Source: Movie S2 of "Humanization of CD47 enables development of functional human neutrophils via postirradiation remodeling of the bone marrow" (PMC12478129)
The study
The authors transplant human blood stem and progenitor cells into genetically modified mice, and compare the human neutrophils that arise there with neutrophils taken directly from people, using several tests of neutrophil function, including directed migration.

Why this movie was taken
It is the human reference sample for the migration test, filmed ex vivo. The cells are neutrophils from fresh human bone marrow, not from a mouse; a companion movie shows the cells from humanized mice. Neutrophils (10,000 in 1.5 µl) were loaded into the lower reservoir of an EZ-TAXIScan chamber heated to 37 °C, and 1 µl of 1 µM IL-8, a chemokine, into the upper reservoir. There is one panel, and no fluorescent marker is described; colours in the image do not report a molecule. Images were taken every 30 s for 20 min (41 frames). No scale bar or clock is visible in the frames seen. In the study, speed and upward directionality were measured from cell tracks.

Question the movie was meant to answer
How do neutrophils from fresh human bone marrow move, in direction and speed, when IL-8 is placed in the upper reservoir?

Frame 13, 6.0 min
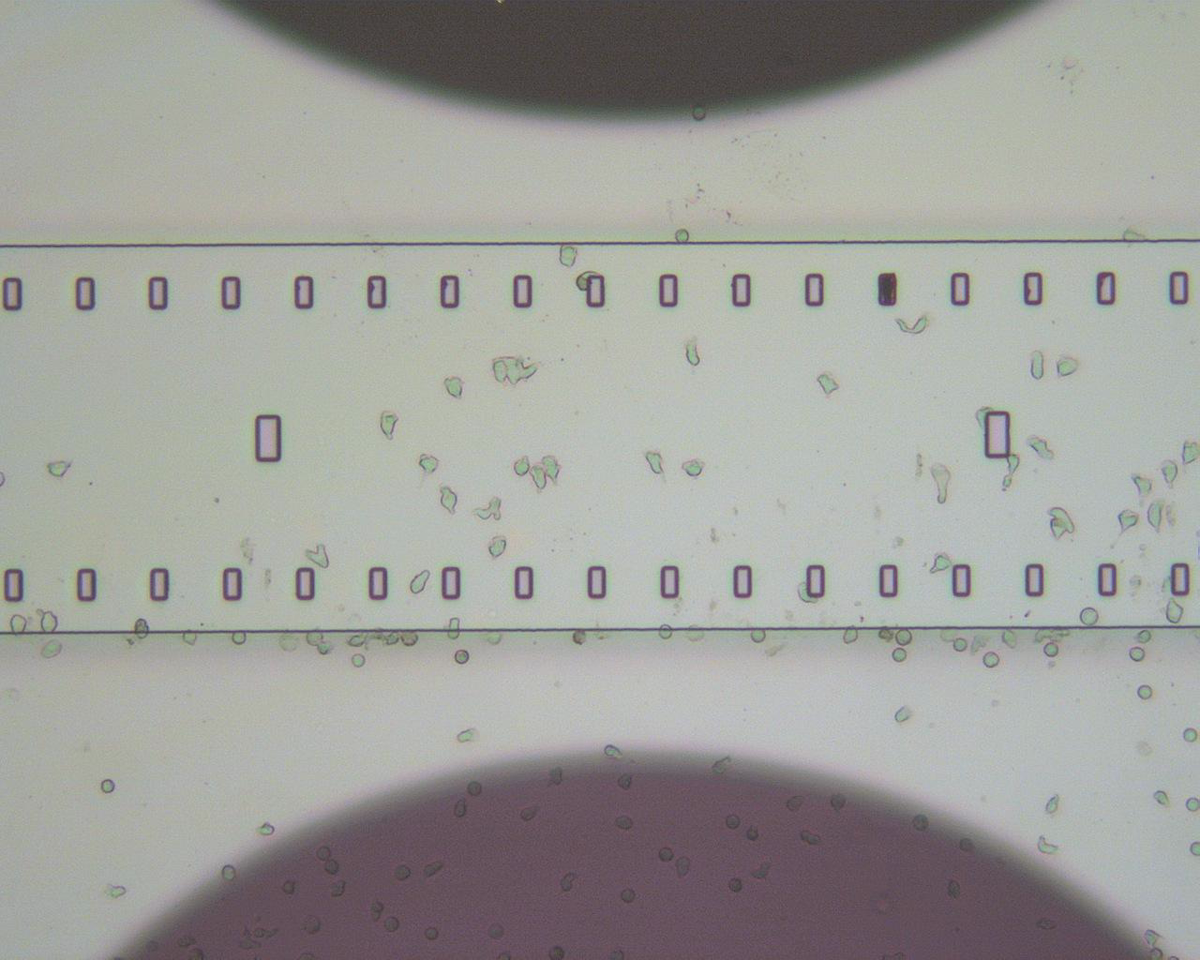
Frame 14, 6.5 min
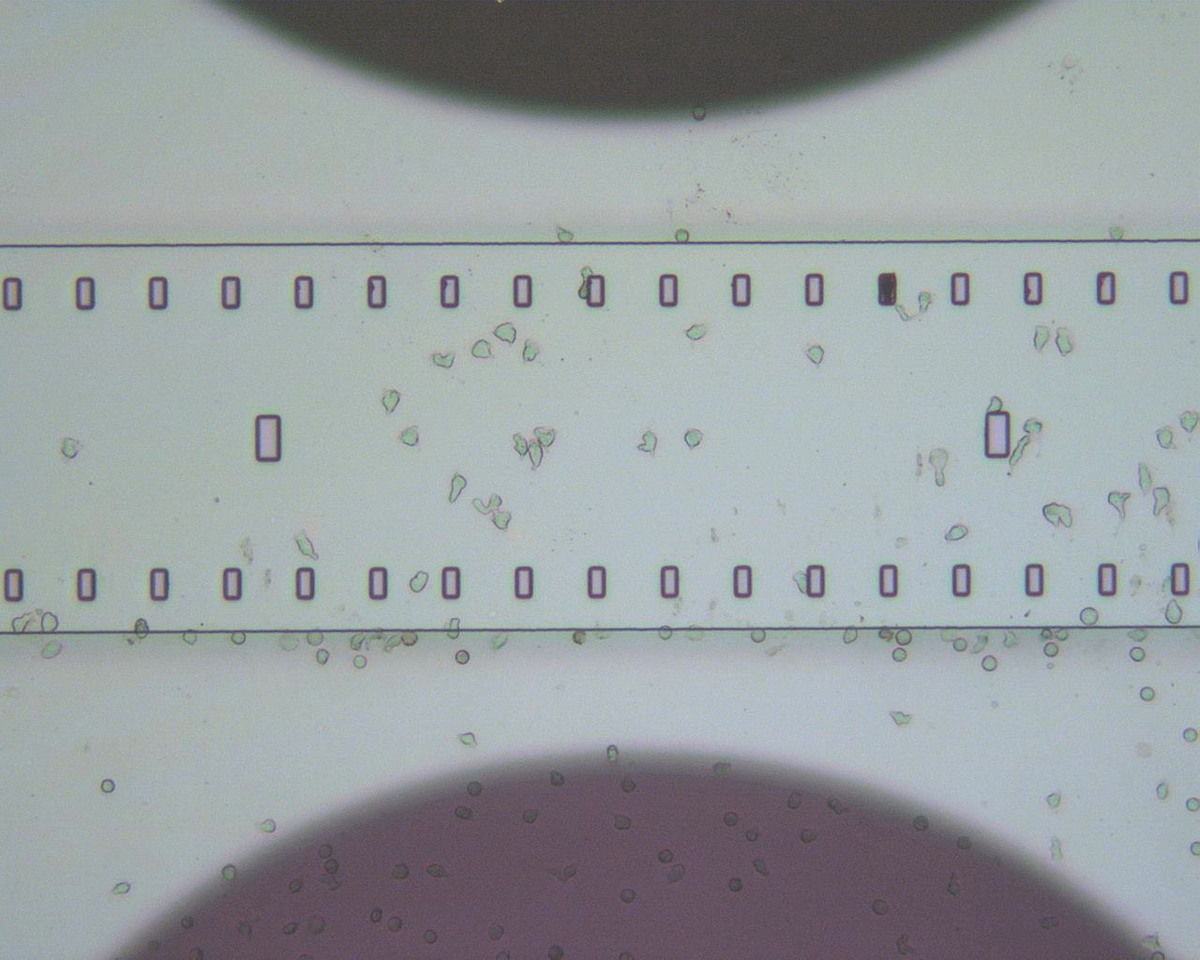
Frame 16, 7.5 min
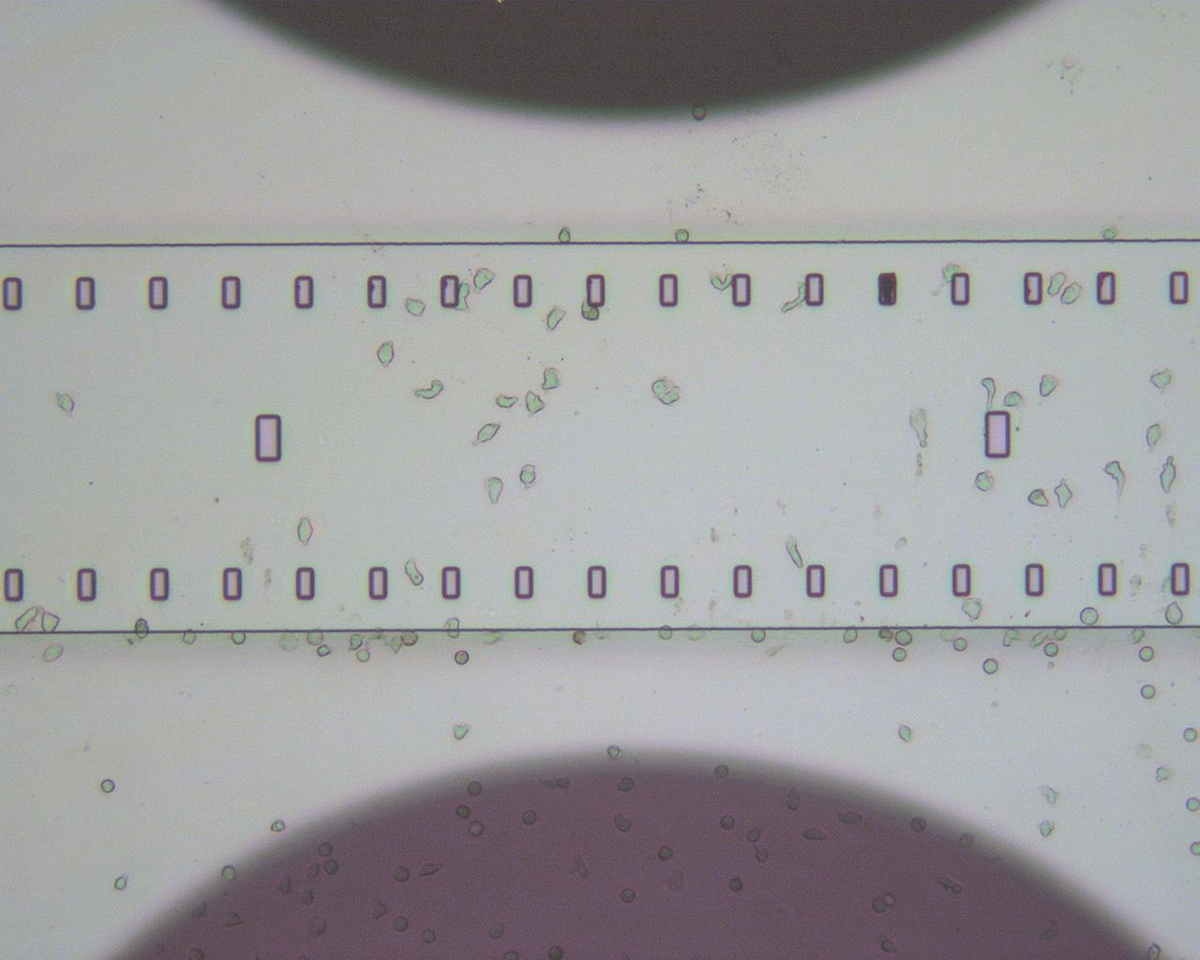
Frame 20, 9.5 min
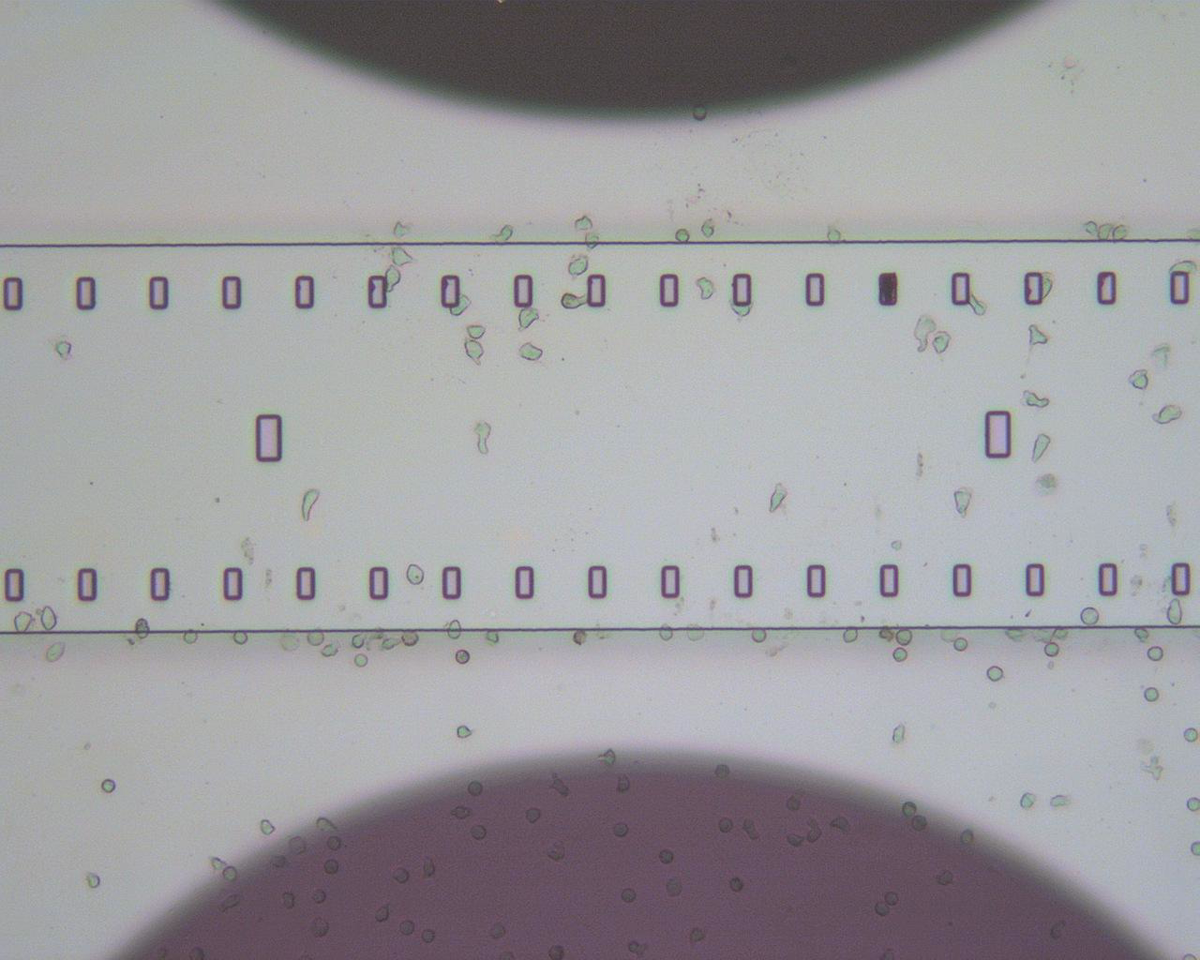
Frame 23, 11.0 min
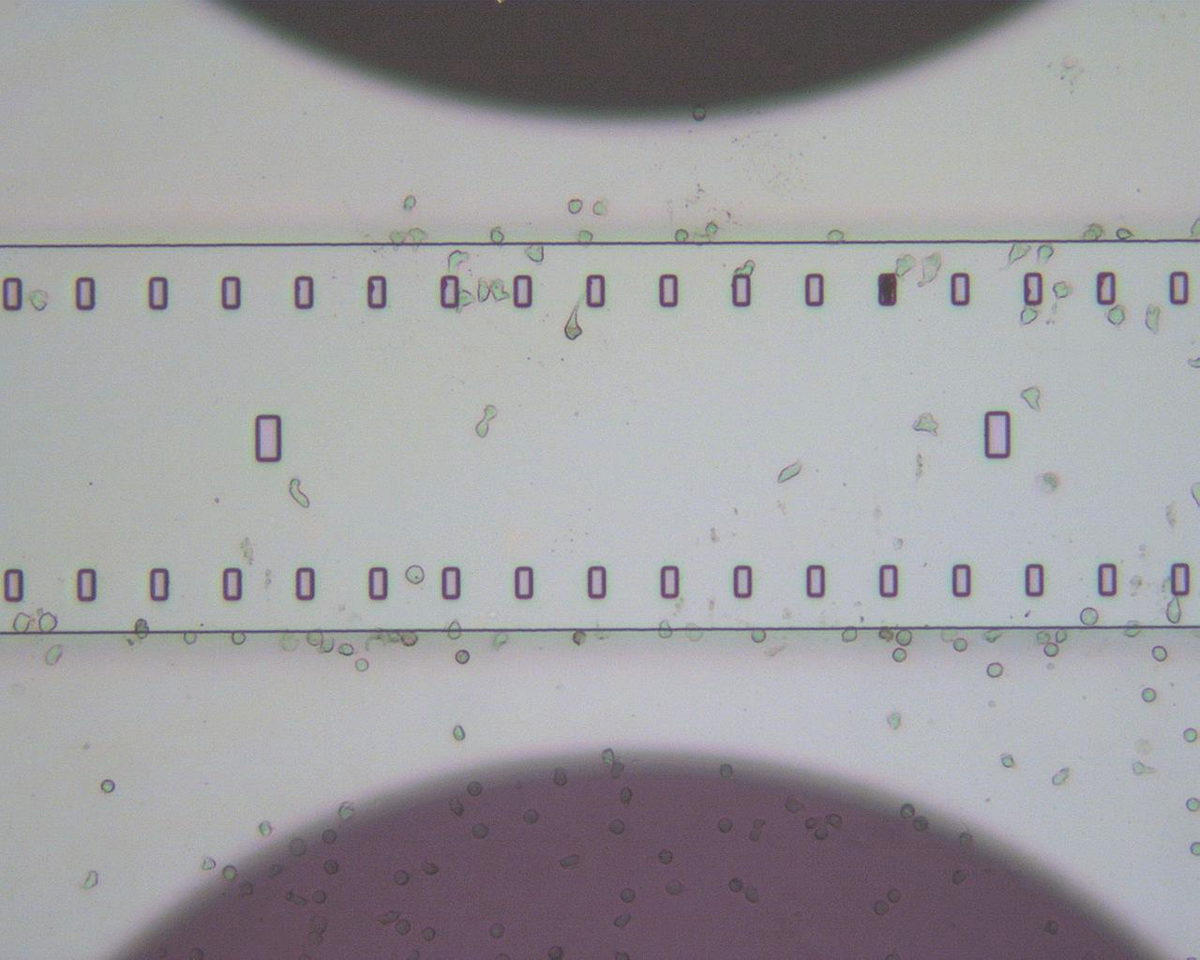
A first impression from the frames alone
The first cell to reach the upper posts later crawls away from IL-8 on a persistent reversed axis. Seen: this dark, granular neutrophil climbs at normal pace, stalls at an upper post, slips below it, frees itself near 11-12 min and then moves away from IL-8 for about five minutes with its tail pointing toward the source. Near the lower posts it turns and moves mostly sideways. Its tail lengthens and shortens repeatedly and the body keeps advancing after the tail leaves the post, so recoil is not enough. Meanwhile other cells still climb. Established: neutrophil repulsion by high chemokine and reverse migration have been reported in other settings. Inference: high IL-8 near the source may have switched or desensitised its receptors, or its front may be locked in memory of an earlier detachment. A motor that works under wrong steering is more informative than a stalled cell.

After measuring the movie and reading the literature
Dark cell rounds a post, crawls away
One unusually dark cell in a human neutrophil migration test climbed towards the attractant, crawled most of the way round a small post, and then crawled back down for about seven minutes while paler cells kept climbing; why it turned, and whether it is a neutrophil at all, is untested.

What is missing comes first. The cause of this reversal and the type of cell are untested: no count of reversals per post contact was made, and there is no uniform or no-IL-8 control and no cell marker. Everything below rests on one cell.

Neutrophils normally climb an IL-8 gradient and stop near the source. In this human bone-marrow control, one conspicuous dark cell climbed and then returned. That observation is real. It climbed fast and straight (44.9 px/min, straightness 0.99), met an upper post in frame 10, and crawled round it: up the right wall, across the top, down the left wall and under the lower edge by frame 16. So the first downward turn followed a wall, about five minutes before the free run. Its rear then stayed on the post to about frame 23 while the body swung down, left, slightly up and down again. Then it moved 215 px down in frames 22-37, in 15 of 15 steps, and finally turned sideways. It covered 180 px of this after frame 24, so recoil fails. Frame drift was small and corrected.

Nearby cells still climbed: 38 of 39 matched bystander steps in frames 22-31 were upward, including one cell 68-145 px away. Later the upward share fell to 82% of 17 steps, so a weakening gradient may contribute to the sideways ending.

The cell is an optical outlier: none of 191 size-matched detections was as dark, though one nearly stationary cell came close. Calling it a neutrophil is an assumption. Positive selection was used, and eosinophils contaminate at least one other human neutrophil preparation, but eosinophil identity here is a guess.

No comparable long reversal appeared in 52 moving track fragments of Movie S1, but S1 contained no persistently dark moving cell. Three short downward excursions in the main movie remain unchecked, two of them near upper posts.

I prefer an obstacle-guided turn followed by persistent polarity and poor gradient reading, at about 50%. Stable polarity is established. Against it, seven minutes is long, the tethered swing shows the post did not fix the heading, and other cells touch posts and carry on (by eye). Repulsion or desensitisation by high IL-8, about 30%, is reported for human neutrophils and not excluded.

Fig. 4A and the text passages read do not show this reversal, nor do passages of the earlier paper. Movement away from IL-8 is known, so this is one new instance with a possible mechanical trigger.

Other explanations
1. IL-8 chemorepulsion or receptor desensitisation near the source (about 30%). For: the turn is at the row of posts nearest the source; both are reported in human neutrophils. Against: many pale cells pass this zone and gather at the upper edge (not counted per cell); the downward turn is first wall-following. Not excluded: no dose or receptor test.
2. Weakening gradient plus persistent random motion (about 10%). For: the upward fraction falls to 82% (n=17) and mean upward step from 13.5 to 9.1 px after frame 32; late sideways leg. Against: 38 of 39 bystander steps were upward in frames 22-31, when most of the descent happened.
3. Another attractant below, or a cell-type-specific cue (about 6%). Untested; the sideways turn near the lower posts is mildly against.
4. Recoil, towing or flow (under 2%). Against: 180 px of travel after frame 24, changing cell shape, neighbours moving the other way.
5. Cell swap (under 2%). Against: continuous dark appearance through the post passage.

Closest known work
Nearest opened: PMC8653704 (review), which describes Tharp et al. (human neutrophils move persistently away from IL-8 at high dose), Hamza et al. (retrotaxis) and Wang et al. (more reverse migration in IL-8 under confinement). I read the review, not those originals. Same: persistent movement away from IL-8. Different, and all that is left as new: one cell, on an open terrace, whose turn follows the wall of a post with its rear held there.
PMC5789854 (opened): IL-8 gives dispersing, low-directionality migration in mazes and is cited as causing movement both towards and away. Different: 10 µm channels.
PMC8595366 (opened): refractory rear and U-turns. Different: optogenetics in HL60 cells in channels.
PMC9630475 (opened): EZ-TAXIScan of human neutrophils, uropod retraction defect, retrotaxis in separate channels; eosinophils the main contaminant of its Ficoll-based preparation, not of this one.
PMC9618085 (opened): earlier publication of the human reference data.
PMC3134199 (listing only): eosinophil chemotaxis to NK-cell supernatants via IL-8.

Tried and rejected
Automatic following from frame 1 jumped to the pale companion from frame 3; replaced by hand seeds with centroid refinement. Band-based drift estimates were unreliable and replaced by whole-terrace registration. Recoil, flow, drift and swap were checked and rejected. Three other downward excursions in the main movie, 37 px from (969,265), 39 px from (746,268), 53 px from (1173,601), were not checked by eye. The first two begin near the upper posts, so short reversals in other cells are not excluded; only long ones are absent. Not done: per-cell count of post contacts.

